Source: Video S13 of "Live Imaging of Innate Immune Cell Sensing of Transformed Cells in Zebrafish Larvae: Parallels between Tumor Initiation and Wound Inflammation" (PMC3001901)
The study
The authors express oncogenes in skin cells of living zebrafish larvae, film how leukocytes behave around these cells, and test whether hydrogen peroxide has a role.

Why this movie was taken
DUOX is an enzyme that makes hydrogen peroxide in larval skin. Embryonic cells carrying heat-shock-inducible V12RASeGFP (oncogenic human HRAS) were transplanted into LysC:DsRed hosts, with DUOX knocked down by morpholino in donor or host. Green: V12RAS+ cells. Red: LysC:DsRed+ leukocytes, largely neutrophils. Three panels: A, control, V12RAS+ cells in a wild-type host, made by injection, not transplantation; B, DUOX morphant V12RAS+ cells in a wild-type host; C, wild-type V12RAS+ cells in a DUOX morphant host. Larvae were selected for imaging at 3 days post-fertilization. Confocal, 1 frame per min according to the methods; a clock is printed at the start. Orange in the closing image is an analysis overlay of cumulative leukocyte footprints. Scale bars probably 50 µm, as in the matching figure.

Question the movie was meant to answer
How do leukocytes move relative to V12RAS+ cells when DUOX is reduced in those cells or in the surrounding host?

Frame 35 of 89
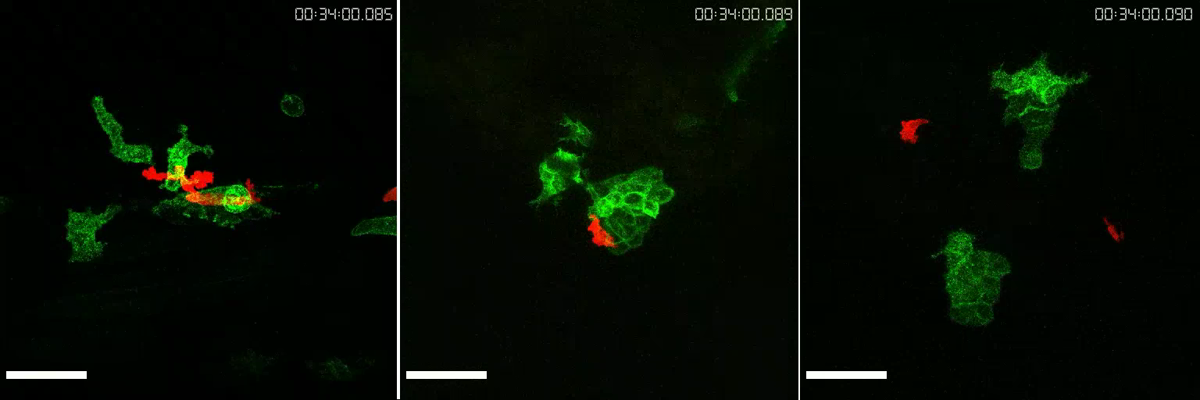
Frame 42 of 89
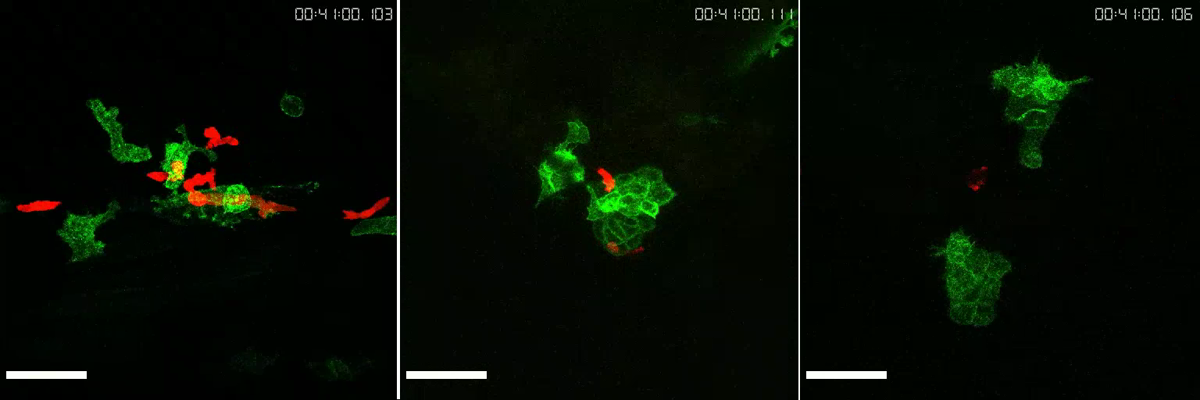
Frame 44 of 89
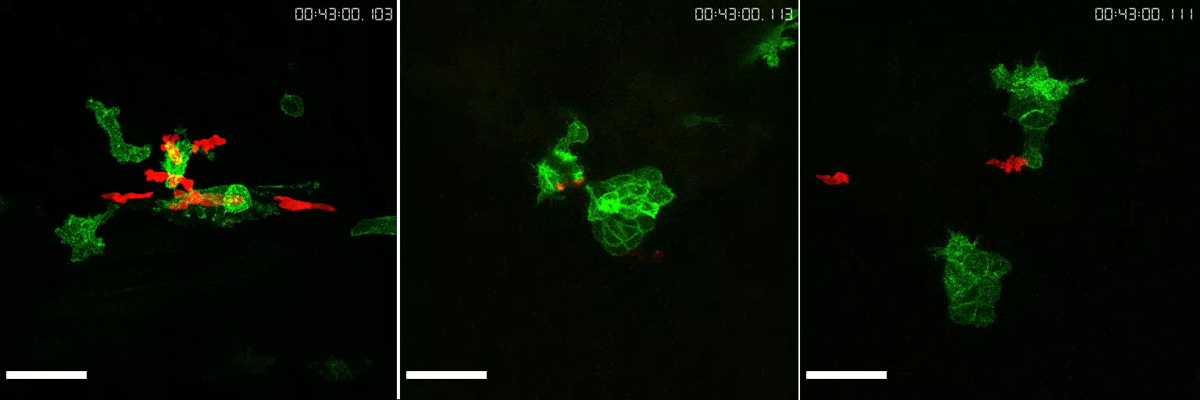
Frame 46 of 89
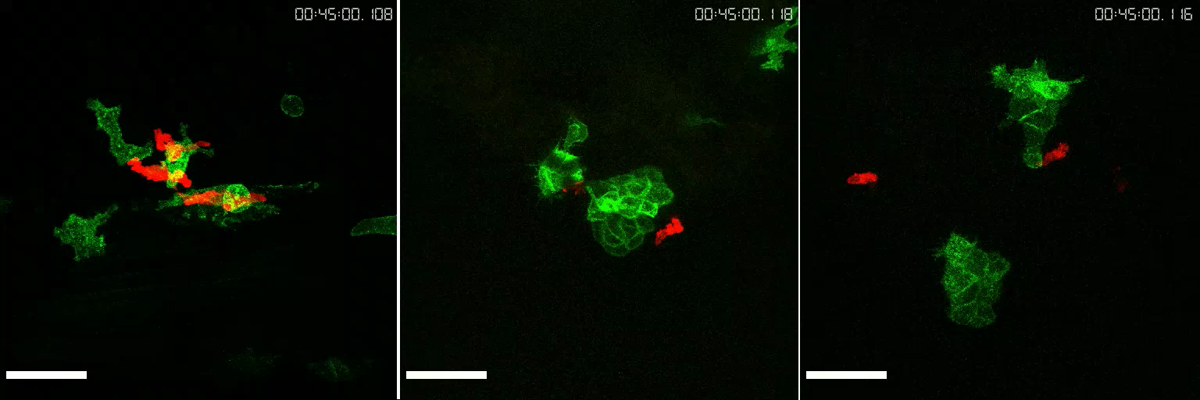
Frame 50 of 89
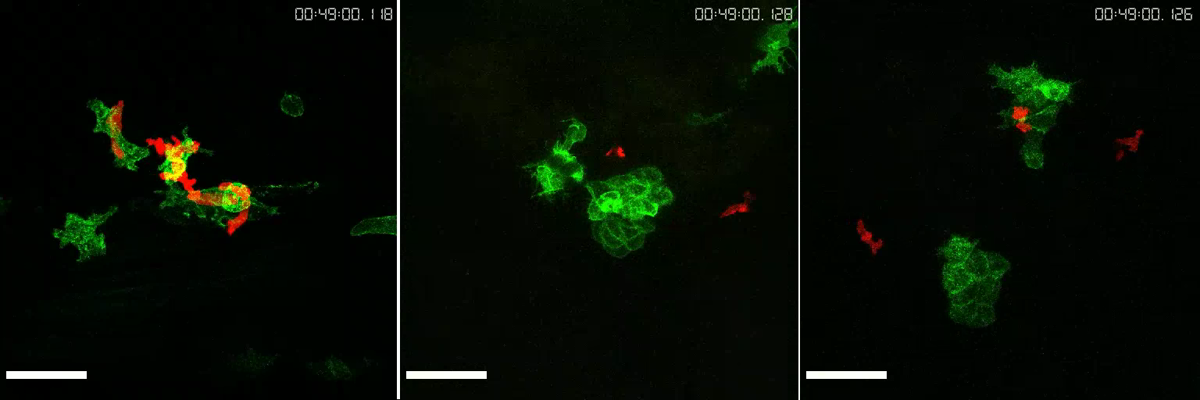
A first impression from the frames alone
The compact V12RAS+ cell seems to grow new processes at sites leukocytes have just occupied. Frames: a leukocyte occupies the cell's upper side corner in frames 13-33, and a hooked V12RASeGFP arm stands there from about frames 35-50. A leukocyte bridges the lower-left flank in frames 46-51. As it withdraws, a leaf-shaped V12RASeGFP outline is left on that side (frames 53-56), and by frame 58 LysC:DsRed signal is back there. Leukocytes use the lower tip repeatedly, and by frames 76-88 it has become a foot reaching toward the elongated cell. Inference: crawling leukocytes may pull out membrane, or contact may trigger RAS-driven protrusion, so leukocytes would be reshaping their target. Alternatively, spontaneous protrusions could attract leukocytes, or a bright leukocyte could hide a process that was already there.

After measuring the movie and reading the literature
No clear link between cell arms and leukocytes
A cancer-gene-expressing skin cell really does push out new arms while white blood cells crawl over it, but one movie cannot tie the arms to that contact, and in less-visited fields 19 of 33 such arms formed with no labelled white blood cell beside them.

The first reader saw a compact V12RAS+ cell in the control panel sprout an arm, a leaf and a foot where leukocytes had just been. The movie cannot settle this for that cell: planting two or three contact-linked protrusions there goes undetected, and leukocyte-depleted larvae, the decisive test, are not among the movies.

The processes are real. They stand out in green alone, well above DsRed bleed. The order holds for one of three. The arm begins before any labelled leukocyte enters that corner, does not advance through frames 11-23, and starts to lengthen again in red-free frames 24-28; it is visible ten frames earlier than stated. The leaf does fit: a leukocyte sits on the flank until about frame 50, then a lobe grows over frames 51-57 with no labelled cell on it, and shrinks as one returns. The foot is too often covered to judge.

Across panel A I compared 22 broad, lasting protrusions with time-shifted leukocytes. In the 1-3 frame window, which detects five planted events, contact beforehand is at chance: 0.319 against 0.297, p=0.35. Against my reading, windows of 5 and 10 frames give p=0.05 and 0.03 at one brightness threshold, though not at the other (0.92 and 0.65).

In the two fields with little contact, 19 of 33 protrusions (11 of 23 at the stricter threshold) formed with no labelled leukocyte beside them during or in the ten frames before; in the crowded control only 2 of 22 (4 of 22) did. So visible contact is not required in those fields. Rates per rim length are similar, but the intervals allow a twofold difference, and at the stricter threshold the control is nominally higher (1.57 and 1.29 times). These are also single, transplanted, DUOX-manipulated clones.

The one clear excess in the compact cell runs the other way: leukocytes are at new protrusions in the following ten frames more than in any of 37 shifts, echoing an earlier hint. It is one cell, many windows, and absent from the whole panel, so protrusions drawing leukocytes is only a lead.

Most likely these cells change shape by themselves in a crowded field. That RAS drives it is untested here.

The source paper already reports mutual protrusions and tethers left by departing leukocytes, and Video S9 shows one. For this movie it scores recruitment and footprints, not target shape; Fig S2 shows only that the knockdown works. A preprint has neutrophils pushing and pulling on larval epidermis. What remains new is one unreplicated lobe.

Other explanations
1. New protrusions come first and leukocytes visit them. About 20%. For: in the compact cell, visits in the 10 frames after a protrusion exceed all 37 shifts at both thresholds, pixel gain 4-6 frames before red is 1.6-2.2 times unvisited rim against a null of 1.3-1.4, and the arm bud precedes its visitor. Against: one cell, many windows tried without correction, not in all of panel A (p=0.14, 0.73) nor in B or C.
2. Contact triggers protrusion after a delay. About 10%. For: leaf; 1-5 and 1-10 frame windows in A at threshold 60. Against: absent at threshold 80, absent at 1-3 frames, arm order wrong.
3. Departing leukocytes pull out membrane. About 8%, mainly for the leaf. For: tethers in S9 and Fig 5B,C. Against: those are threads ending on the leukocyte; the leaf is a broad lobe growing for about 6 min with no labelled cell on it.
4. Bleed, masking or drift. About 2% for the processes as such; masking does blur onset at the foot and any process under red.

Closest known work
PMC3001901 (opened, source) is nearest: same V12RAS+ cells, mutual protrusions and tethers left by departing leukocytes; differs in being thin tethers, with no test against chance in the passages read. What is left as new is one lobe (leaf) at a vacated site, unreplicated.
PMC12889812 (opened, preprint): neutrophils push and pull on zebrafish epidermal cells while squeezing between them; normal epithelium, no new target-cell processes in the passages read.
PMC7226149 (opened, review): contacts between leukocytes and pre-neoplastic zebrafish cells; passages read concern growth, not shape.
PMC8437435 (abstract only): leukocytes prefer existing endothelial protrusions; resembles rival 1, different tissue.
PMC13252579 and PMC13104973 (abstracts only, preprints): RAS drives membrane protrusions through RAC1; not tested with leukocytes.
PMC4585460 (abstract only): neutrophil interactions raise proliferation of RAS cells; shape not mentioned there.

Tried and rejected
Event test "any red in the 10 frames before": 0.61 against 0.63 for shifted red, but 20 planted protrusions did not move it, so it is not used. Uncorrected B and C counts were redone after finding drift (B up to 4.5 px, C up to 6.5 px) with registration and a width filter. The compact-cell timing test was run and is underpowered. Per-pixel ratios show no excess after red in A (mostly below the null at short lags, partly because pixels under red are excluded); C shows a non-significant rise 1-2 frames after red (1.2-1.8 times, null fraction 0.06-0.29). A first drift-corrected script returned no output.

